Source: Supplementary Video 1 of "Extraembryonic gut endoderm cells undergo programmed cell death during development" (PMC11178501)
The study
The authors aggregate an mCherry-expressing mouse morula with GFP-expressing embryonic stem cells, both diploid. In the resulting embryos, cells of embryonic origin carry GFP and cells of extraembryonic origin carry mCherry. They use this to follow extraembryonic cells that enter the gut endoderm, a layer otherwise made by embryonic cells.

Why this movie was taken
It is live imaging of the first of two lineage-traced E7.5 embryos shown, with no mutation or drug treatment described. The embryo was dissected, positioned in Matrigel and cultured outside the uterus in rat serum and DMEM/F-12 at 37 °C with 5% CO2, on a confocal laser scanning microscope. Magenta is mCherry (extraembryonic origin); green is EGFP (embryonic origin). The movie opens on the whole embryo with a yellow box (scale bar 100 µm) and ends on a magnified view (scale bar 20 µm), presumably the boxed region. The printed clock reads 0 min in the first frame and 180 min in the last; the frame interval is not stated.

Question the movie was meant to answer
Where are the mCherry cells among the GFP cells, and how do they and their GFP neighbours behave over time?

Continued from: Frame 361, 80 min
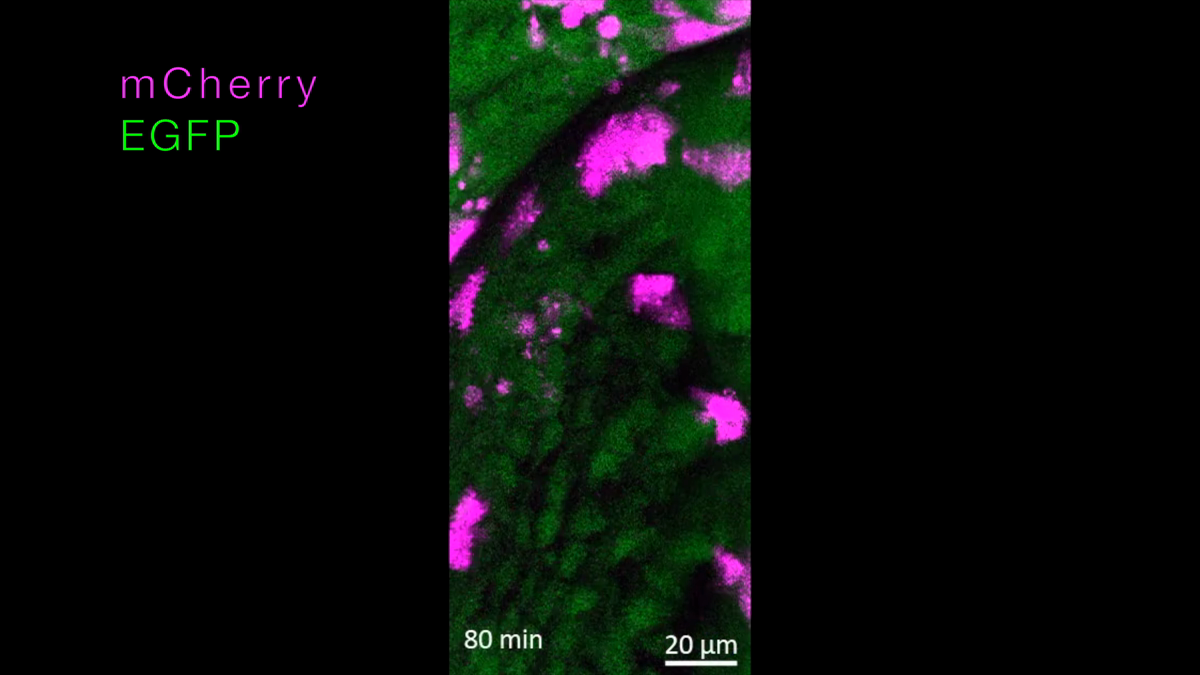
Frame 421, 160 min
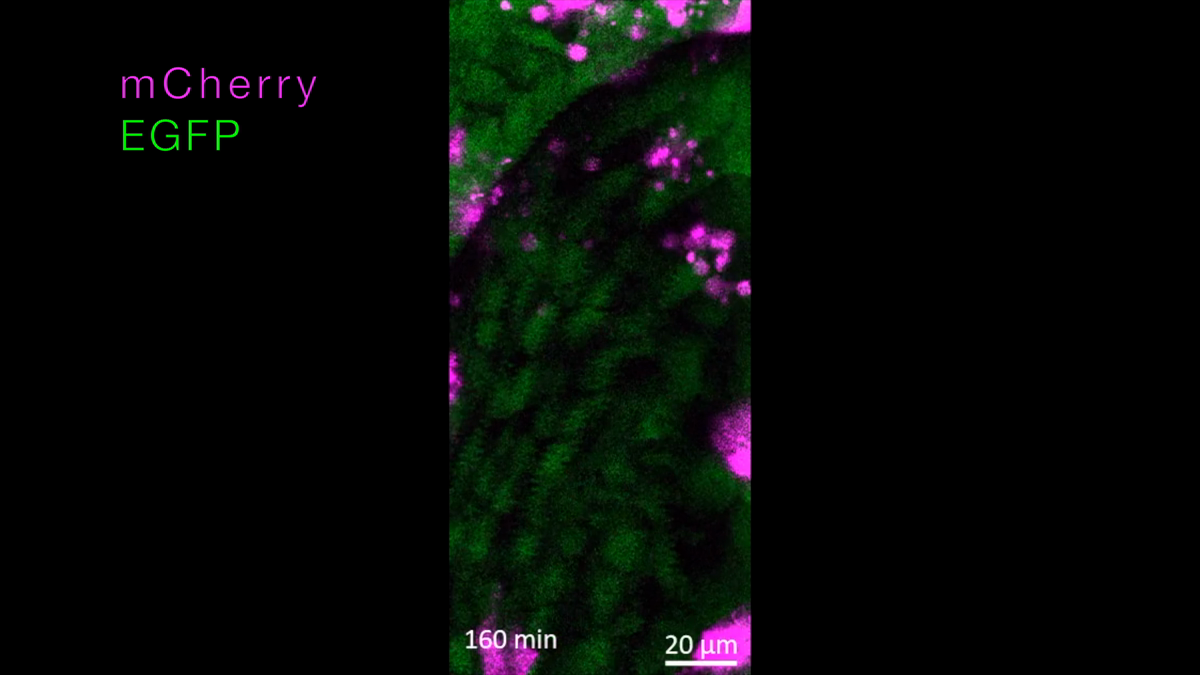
The EGFP view shows where the large extraembryonic-derived cell goes: into the fold. Between 100 and 140 min it reaches the cleft, shrinks to a patch at its edge and leaves only faint mCherry haze there by 160 min, while its EGFP neighbours also darken. It is therefore probably tucked inward rather than dying.

The star-shaped and angular cells instead fragment well behind the cleft, and their clusters are carried roughly 40 µm forward with the EGFP tissue. Their bright bodies sit partly in EGFP-poor gaps, perhaps space left by the dying cell or neighbours lying deeper, so they may not yet be engulfed. The older flank debris overlaps EGFP signal and keeps dimming, as expected if neighbours are digesting it.

Depth is a real alternative for that dimming. EGFP tissue behind the cleft loses nearly a third of its signal between 80 and 160 min, about twice the loss ahead of the cleft, so the folding sheet is probably sinking. The foremost flank debris ends up near the cleft and is most exposed to this; the few faint dots farther back, among EGFP cells still individually visible, give the better case for digestion.

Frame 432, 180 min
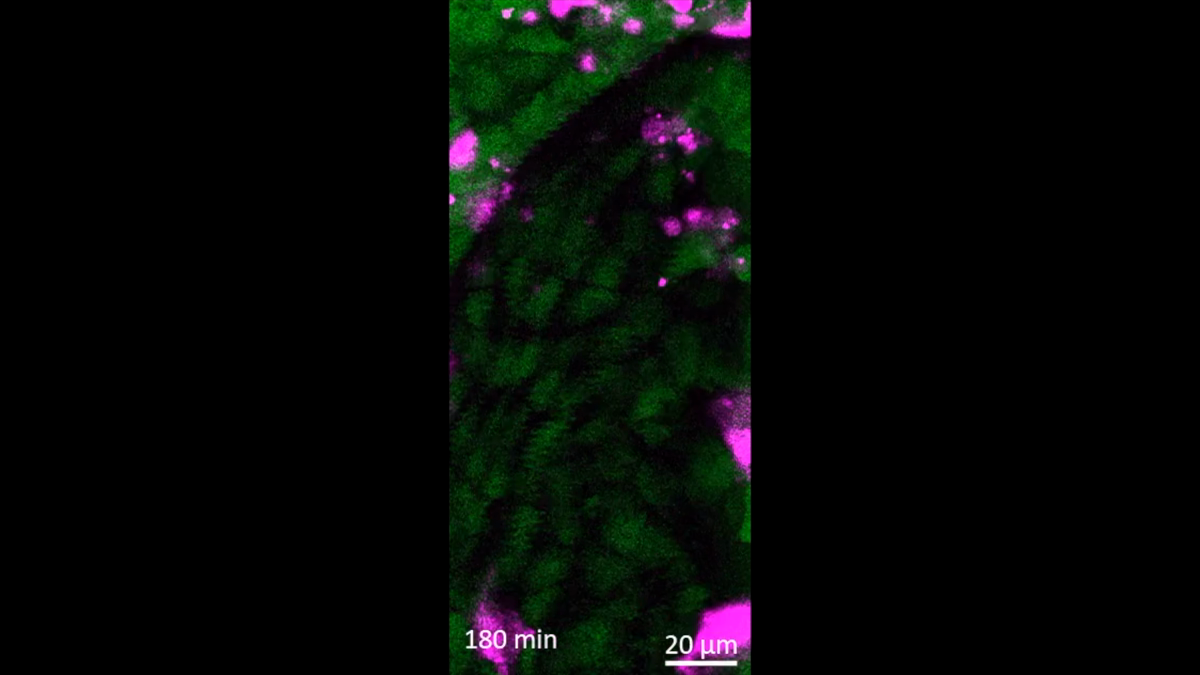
EGFP neighbours may now be starting to handle the remains of the dead extraembryonic-derived cells. Beside the rear cluster, an embryonic cell shows as a wedge of EGFP pressed against the mCherry bodies, and faint mCherry overlaps one part of it. That would fit early engulfment or a neighbour closing the gap, but overlapping depths remain possible. One bright body now sits near the wedge's tip, about 15 µm from the others, so pieces may be shared among several neighbours.

The front cluster, now a grainy patch with a few bright dots, sits close to dim EGFP near the cleft, whereas the rear one still has distinct round bodies against brighter EGFP. The front cell fragmented later, so age alone does not set how remains change, although nearness to the cleft could blur it.

Both clusters advance another 4–7 µm with the EGFP tissue, while the large rear cell stays intact. Selective death and continued folding therefore proceed together.

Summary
The gut endoderm is a mixed epithelium: extraembryonic-derived mCherry cells, probably descended from dispersed visceral endoderm, sit among EGFP cells of embryonic origin. At 0 min they lie singly or in small clusters and line the midline, and fragments already mark probable earlier deaths near the presumed anterior end and in the lateral endoderm. The anterior sheet flows toward a stationary front at about 9–15 µm per 20 min until 120 min, then slows to roughly 3–9 µm. A visible crescent forms by 60 min and deepens to 180 min, probably making the foregut pocket. Both lineages are carried forward together, and a large intact mCherry cell probably folds inward by 160 min.

Within this moving sheet, individual mCherry cells break up: a ragged cell by 40 min, a flank cell between 40 and 80 min, a star-shaped cell by 100 min and an angular cell by 160 min. Shrinkage, blebbing and fragmentation fit apoptosis. Their remains travel with EGFP neighbours and often dim, consistent with leakage, digestion or movement out of focus, while some bodies in unfolded lateral tissue last all three hours. Many other mCherry cells remain intact.

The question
The movie answers the question partly. Location is clear: the whole-embryo views at 0–180 min show mCherry cells scattered through the EGFP endoderm and along its midline. Shared movement is also clear, because tracked mCherry cells and EGFP files advance and slow together. Fragmentation of several mCherry cells is well supported by the magnified mCherry frames at 0–80 and 80–160 min, but apoptosis lacks a marker. The neighbours' response is unresolved here: EGFP tissue stays continuous around the flank cell at 40–80 min, and a wedge of EGFP abuts debris at 180 min, but engulfment cannot be told from overlapping depths. The study's LysoTracker movie of another embryo adds support: an elongated mCherry cell breaks into round bodies, which gain LysoTracker signal over the next 40–80 min while nearby elongated mCherry cells stay low. The remains there become acidic, as inside phagolysosomes, although the owner of the compartment is not shown. Folding also hides cells, so the fraction lost cannot be counted.

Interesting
First, mCherry cells fragment while nearby mCherry cells stay whole, and no comparable EGFP fragments stand out. Death may depend on origin plus local or cell-intrinsic state. I am fairly confident that death is selective among mCherry cells, but less so about lineage bias, because diffuse EGFP could hide fragments. Caspase-3 staining scored by lineage, a chimera with swapped labels and caspase inhibition would test this.

Second, remains persist for tens of minutes to hours and change unevenly: at 180 min the later-fragmented front cluster is grainier but has kept its total signal, whereas the rear one keeps round bodies but has dimmed by about a quarter in 20 min. Engulfment timing or phagocyte differences could explain this, as could depth near the cleft. Confidence is low; membrane and lysosome reporters with volumetric imaging would help.

Third, some lateral mCherry cells show dark inclusions or rings, and at least one became compact again, at 100–120 min, while others gained spaces by 180 min. Yolk-sac visceral endoderm cells carry huge endocytic vesicles (PMC11498936), so these may be inherited vacuoles that swell and empty, or engulfed debris. The reversibility is moderately certain, its cause speculative; endocytic tracers and phagocytosis reporters would separate these.

